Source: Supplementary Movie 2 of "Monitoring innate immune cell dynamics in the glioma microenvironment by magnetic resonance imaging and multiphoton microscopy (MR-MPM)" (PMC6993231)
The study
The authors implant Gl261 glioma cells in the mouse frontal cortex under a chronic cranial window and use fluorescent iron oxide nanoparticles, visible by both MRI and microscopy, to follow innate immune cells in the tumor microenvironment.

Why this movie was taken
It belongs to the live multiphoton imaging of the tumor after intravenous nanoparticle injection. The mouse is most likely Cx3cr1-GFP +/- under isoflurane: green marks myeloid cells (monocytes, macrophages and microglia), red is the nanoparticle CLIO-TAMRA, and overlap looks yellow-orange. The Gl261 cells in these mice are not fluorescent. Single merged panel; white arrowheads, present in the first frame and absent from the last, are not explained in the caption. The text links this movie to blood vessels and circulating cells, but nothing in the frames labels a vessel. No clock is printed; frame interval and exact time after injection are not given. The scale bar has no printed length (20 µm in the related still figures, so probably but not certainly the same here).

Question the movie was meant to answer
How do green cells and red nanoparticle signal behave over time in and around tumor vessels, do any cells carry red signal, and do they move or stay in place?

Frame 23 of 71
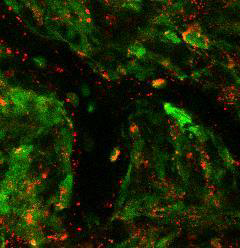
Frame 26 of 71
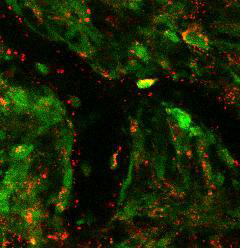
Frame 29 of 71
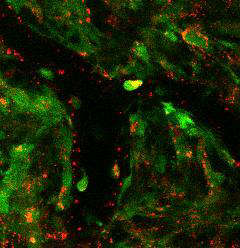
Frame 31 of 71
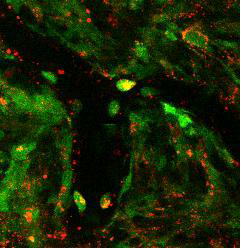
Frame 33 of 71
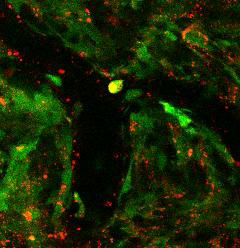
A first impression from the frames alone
A CLIO-TAMRA body left behind by a crawling loaded cell turns ring-like, drifts the same way and fades. In frames 25-27 a CLIO-TAMRA punctum sits at the rear tip of the stretched loaded cell, joined to it by a thin strand. The cell has separated from it by frame 29. The punctum then looks larger, dimmer and somewhat hollow in frames 31-33, sits slightly farther down the stem by frames 35-36, and is hard to find by frame 39. The notes read it as a fixed wall punctum because it lay in line with others, but slow drift and fading fit a fixed deposit poorly. From other work, migrating leukocytes can leave membrane on retraction fibres, including migrasomes. A nanoparticle-filled remnant left in a tumor vessel is a speculative but interesting route for moving label from monocytes to the wall. A vesicle inside an endothelial cell, or a small cell fragment leaving focus, remains possible.

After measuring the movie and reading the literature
Crawling cell briefly tethered to a red spot
In one mouse brain-tumor vessel, one nanoparticle-loaded cell crawled away while a thin strand briefly joined it to a red spot behind it, but untouched red spots also appear and fade in the same way, so the movie cannot show that the cell left the spot behind.

The finding asks whether a crawling, nanoparticle-filled cell in a glioma vessel leaves a piece of itself behind. The tests that would settle it, a membrane label, depth stacks and a longer history, cannot be run on this film. The one control that could be run weakens the claim: red spots that suddenly appear or vanish are not special to cells. Of ten abrupt onsets in the dark lumen of two movies, five had no bright green signal nearby; of eight other abrupt losses, five had none.

The first half of the observation is real, in one cell. A compact red spot stays in place in frames 25-29 while the loaded cell moves away. A thin red strand joins them in frames 26-28, above parallel lines beside it, and is near background by frame 29. This looks like a cell rear tethered to a fixed point. Three other tracks of red-bearing crawling cells, two of them possibly one cell, left no such body.

Where the spot came from is open. Frames 1-22 are one frozen image. The cell covers the site in frame 22, it is dark in frame 24 and bright in frame 25, directly behind the cell's rear. That fits cell-carried material, and no field-wide change occurs at that moment. But red deposits line the walls, as in Fig S1A, and one 35 pixels away brightened and dimmed over almost the same frames. A tail stuck to an existing deposit is now the likelier reading.

The second half is not supported as written. The spot makes one clear step at frames 29-30 and a smaller one at 32-33, without steady drift. It forms no ring, and red signal persists within a few pixels to the last frame. An untouched wall spot in Movie 1 halves in one frame, broadens, recovers and dims again. Focus or small wall movement explains the fading best. Against this, the step is larger than the control's wander, and the field as a whole dimmed little.

The paper reports loaded monocytes crawling and particles along the wall, but no tether or remnant. Shedding from retraction fibres by blood monocytes has been filmed in mouse liver (PMC11625823). Only nanoparticle cargo in a glioma vessel would be new, and I put that at 22%.

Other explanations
1. Cell-derived remnant or migrasome-like body (about 35%). For: site dark in frame 24, bright in frame 25 at the cell's rear, joined by a strand; no field-wide jump at 24-25. Against: 1 of 4 tracks; no GFP or membrane marker; no fission seen; 5 of 10 abrupt onsets have no bright green near.
2. Existing wall deposit gripped by the tail or uncovered by it (about 50%). For: wall puncta rows in frame 1 and Fig S1A iii; red spots near the site to frame 71; a wall spot at (121,184) brightens 33 to 120 over frames 24-29 and is 34 in frame 30. Against: not visible in frame 24.
3. Free particle cluster or small fragment arriving and sticking (within the remaining 15%). For: sudden onset. Against: arrival not seen.
For the later phase: (a) two deposits exchanging focus, (120,148) and (118,155), about 45%; both spots are present in frames 59-64, against: the exchange at 29-30 is abrupt. (b) One body refocusing with local wall movement, about 30%. (c) One body slipping downstream after the tether is lost, about 25%; for: step along the cell's path while a neighbour stays; against: no continued drift and the field changes at the same time.
4. Vesicle inside an endothelial cell: untestable; the paper's CD31 stain shows no direct co-localization.
5. Codec artefact: block edges are visible and can sharpen changes, but do not make a five-frame compact spot.

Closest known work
Nearest: PMC11625823 (passages opened). Intravital imaging of mouse liver after LPS shows blood monocytes shedding particles, with free CCR2-positive particles detached from retraction fibres. Same: blood monocytes, fibre at the rear, trailing particle. Differs: liver, LPS, membrane label, many cells, Tspan9 knockout. Left as new here: nanoparticle cargo and a glioma vessel, from one unproven event.
PMC11977381 (opened): commentary on that work.
PMC11251984 (passages opened): neutrophil migrasomes in liver vessels; other cell type, no nanoparticle cargo.
PMC10431918 (passages opened): CD31 controls detachment of the neutrophil rear; bears on a tail held to the wall.
Title and abstract only: PMC10319857 (macrophage migrasomes sticking to brain vessels in amyloid angiopathy), PMC8230032 (leukocyte tethers about 20 µm long), PMC8485030 (patrolling monocytes clear particles from endothelium).
My searches turned up no nanoparticle-filled monocyte remnant in a glioma vessel.

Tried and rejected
Sudden onset as proof of cell origin: rejected, 5 of 10 abrupt onsets and 5 of 8 other abrupt offsets have no bright green within 12 px (a first run of this scan failed with an error; thresholds are mine, and for this punctum the prior-frame value of 72 includes the cell edge). Rigid drift: rejected, global shift changes about 0.5 px over frames 29-34 and a neighbour stays put. Field-wide focus loss at 29-30: not supported, median ratio 0.94, although correlation is lower in 29-34. Field-wide focus jump at 24-25: not supported. Ring: rejected. Bleaching: unlikely, signal near the site rises again by frames 66-71. Deposit left at (109,204), where the same cell passes: integrated red 1,700-2,550 before, 2,200-2,700 after, then 1,300-2,300, no clear gain. A rough count of spots brighter in frames 25-29 than before or after gave 4 of 30, including this one and spots on cell paths.

